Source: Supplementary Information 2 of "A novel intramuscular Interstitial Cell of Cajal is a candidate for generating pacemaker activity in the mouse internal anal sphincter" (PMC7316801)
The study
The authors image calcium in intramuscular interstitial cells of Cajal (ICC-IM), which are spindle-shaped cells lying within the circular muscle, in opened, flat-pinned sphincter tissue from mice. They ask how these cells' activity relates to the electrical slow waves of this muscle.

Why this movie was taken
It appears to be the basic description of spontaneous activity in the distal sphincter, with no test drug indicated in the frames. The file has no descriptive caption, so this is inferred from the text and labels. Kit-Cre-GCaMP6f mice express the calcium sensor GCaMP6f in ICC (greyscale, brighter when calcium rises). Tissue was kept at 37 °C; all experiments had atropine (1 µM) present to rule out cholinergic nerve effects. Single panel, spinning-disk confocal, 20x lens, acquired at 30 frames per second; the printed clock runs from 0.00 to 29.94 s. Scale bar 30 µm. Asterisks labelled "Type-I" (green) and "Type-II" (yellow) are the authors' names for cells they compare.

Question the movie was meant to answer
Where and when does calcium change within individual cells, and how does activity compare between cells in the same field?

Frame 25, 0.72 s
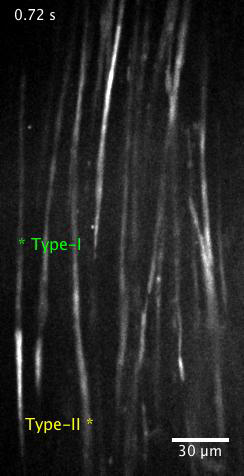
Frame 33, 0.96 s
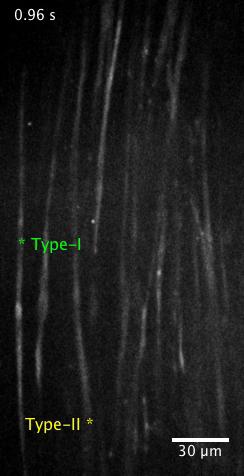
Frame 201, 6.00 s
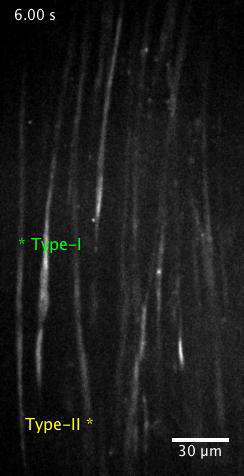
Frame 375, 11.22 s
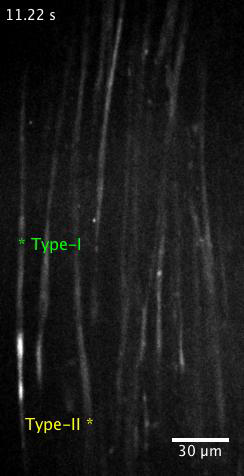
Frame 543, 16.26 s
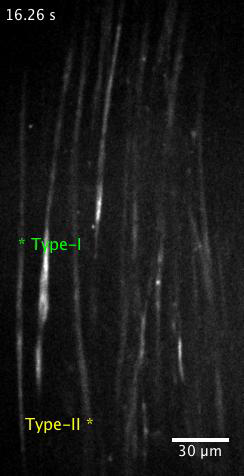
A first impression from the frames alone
Type-I calcium segments repeatedly end at nearly the same sharp edge. The inner edge of the bright segment lies at almost the same place at 0.72, 4.26, 11.22, 22.20 and 24.78 s, within roughly 3 µm, which is comparable to the tissue shift. Other tracked events jump a dim gap just beyond it (0.81 s), begin near it (19.59 s) or slow on approaching the swelling (25.73–26.14 s). The notes stressed shifting start points, but the stopping place may be fixed. A gap in endoplasmic reticulum or release channels, a constriction or a cell-cell junction could act as a leaky barrier. The estimate comes from a few snapshots, not every event.

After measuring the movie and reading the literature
Calcium wave's sharp edge is mostly dim spot
In one interstitial cell of the mouse anal sphincter, bright calcium signals seem to stop at a fixed line, but that line borders a stretch of the cell that is always dimmer, and 18 of about 25 waves can be followed through it.

No stain, depth series or second movie exists, so the cause of what follows cannot be tested, and everything concerns one Type-I cell over 30 s.

Calcium waves run along this cell in both directions, roughly once every 1.2–1.4 s. The first reader noticed that the bright lower segment always ends at the same sharp line, and asked whether a structure stops the waves there.

The line is real: in 25 of 25 events the edge sits at row 330, SD 2.3 pixels.

It is not where most waves stop. Just above it lies a stretch of about 16 rows that is dim even between events: resting fluorescence is about half that on either side, and event amplitude falls nearly in proportion. When every row is scaled to its own event size, apparent ends fall from 21 to 8–10 and tracked crossings rise from 4 to 15–18. As a control, the same dip was imposed on three well-conducting stretches; crossings visible at a fixed threshold fell from 21, 19 and 14 to 6 each, close to the 4 at the real gap. Eighteen tracks span the gap, against at most 11 when the halves are shifted in time, and 17–23 elsewhere. In 8 of 9 slow crossings the signal peaks inside the gap at an intermediate time, although in 3 of 9 blur from the two sides could account for its size.

Some results go the other way. Seven of 25 lower tracks do end in the gap, transit is slower there (0.24 s against 0.06–0.18 s), and coupling across it is weak by two simpler measures. Ends are in excess in this window if it is chosen beforehand (p=0.015–0.023), but a denser cluster lies at rows 387–409, and a free-window test gives p about 0.5. A mild local hindrance is thus not excluded. Refractoriness is plausible for four of the seven ends, but the direct comparison is not significant (p=0.10).

The stretch is slightly wider, not narrower, against a constriction; a nucleus or a bend out of focus would fit but is unproven. In the neighbouring fibre the two sides of a similar gap fire at different rates.

The authors' Fig. 1B maps this cell and shows the line with traces crossing it; the text does not discuss it. Their normalisation probably keeps along-cell brightness differences.

One caution: the movie's 30 µm bar and Fig. 1A's 50 µm bar have similar lengths at nearly the same pixel scale, so distances and speeds are uncertain by about 1.6-fold.

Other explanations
1. Leaky structural barrier (ER or release-channel gap, constriction). Test needed: stain ER, IP3 receptors and membrane in this cell; cannot be run. FOR: 7 of 25 real ends; transit 0.24 s against 0.06–0.18 s; tip excess p=0.015–0.023 in the pre-set window. AGAINST: 18 tracks span in both directions; a denser cluster of tips lies elsewhere (rows 387–409) and the free-window test gives p about 0.5; no narrowing. As a secondary contributor about 25%; as cause of the sharp edge about 6%.
2. End-to-end cell junction. FOR: in the neighbouring fibre the two sides of a dim gap at similar rows differ (32 events above, 43–45 below, peak cross-correlation 0.11–0.17). Peak cross-correlation across the Type-I gap is also low (0.22, against 0.32–0.42 on the same side), and ±0.3 s pairing (0.52) is near shuffled (0.49). AGAINST: continuous tracks cross both ways. About 10%.
3. Refractoriness or collision as cause of the 7 real ends. FOR: 4 of 7 follow a far-side discharge by 0.36–0.72 s, shorter than that side's shortest interval (1.02 s) and than any crossed upward case (0.84 s or more); one more (13.8 s) meets an oncoming wave. AGAINST: the direct test is not significant (7 ends against 10 upward crossings, one-sided p=0.10); 2 of 7 are unexplained; post hoc. About 45%.
4. Optical shadow. The neighbour is dim at similar rows, the Type-II fibre is not comparably dim, background is smooth. About 5%.
5. Compression block edge. The 10–90% rise spans 10–13 px and dimness about 16 rows. About 2%.

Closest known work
Nearest: PMC7316801 (source, opened): same cell, plotted in Fig. 1B. What is left as new is only a measurement: the fixed line coincides with a dim stretch that most waves cross.
PMC5889480 (passages read): ICC-DMP of small intestine; transients at multiple sites, localised, said to show no regenerative propagation. Differs: no fixed edge in the passages read; here waves travel long distances within the cell.
PMC5900014 (passages read): ICC-DMP average 5.2 firing sites, spread about 11 µm, velocity about 71 µm/s; no barrier in those passages.
PMC6416298 (passages read): colonic ICC-IM, localised transients measured as spatial spread; no barrier in those passages.
PMC3967686 (not opened; abstract opening only): waves in isolated rabbit urethral ICC.
Searches for waves stopping at a nucleus, ER gap or fixed site returned nothing closer.

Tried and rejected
Correction with the nearby bright spot left the edge sharp; a second spot was tracked too noisily to use. Compression and shadow did not explain the edge. Peak pairing at ±0.3 s across the gap looked like chance (0.52 against 0.49) and cross-correlation there was low (0.22); I think the pairing window cuts off slow crossings, so track spanning with a time-shift null was used, but these two results do go against close coupling. No constriction was found. The refractoriness test came out non-significant (p=0.10), so that rival was lowered. The free-window test did not single out the gap as an end site (p about 0.5). Not run because no data exist: staining, z-stack, other Type-I cells in raw form.

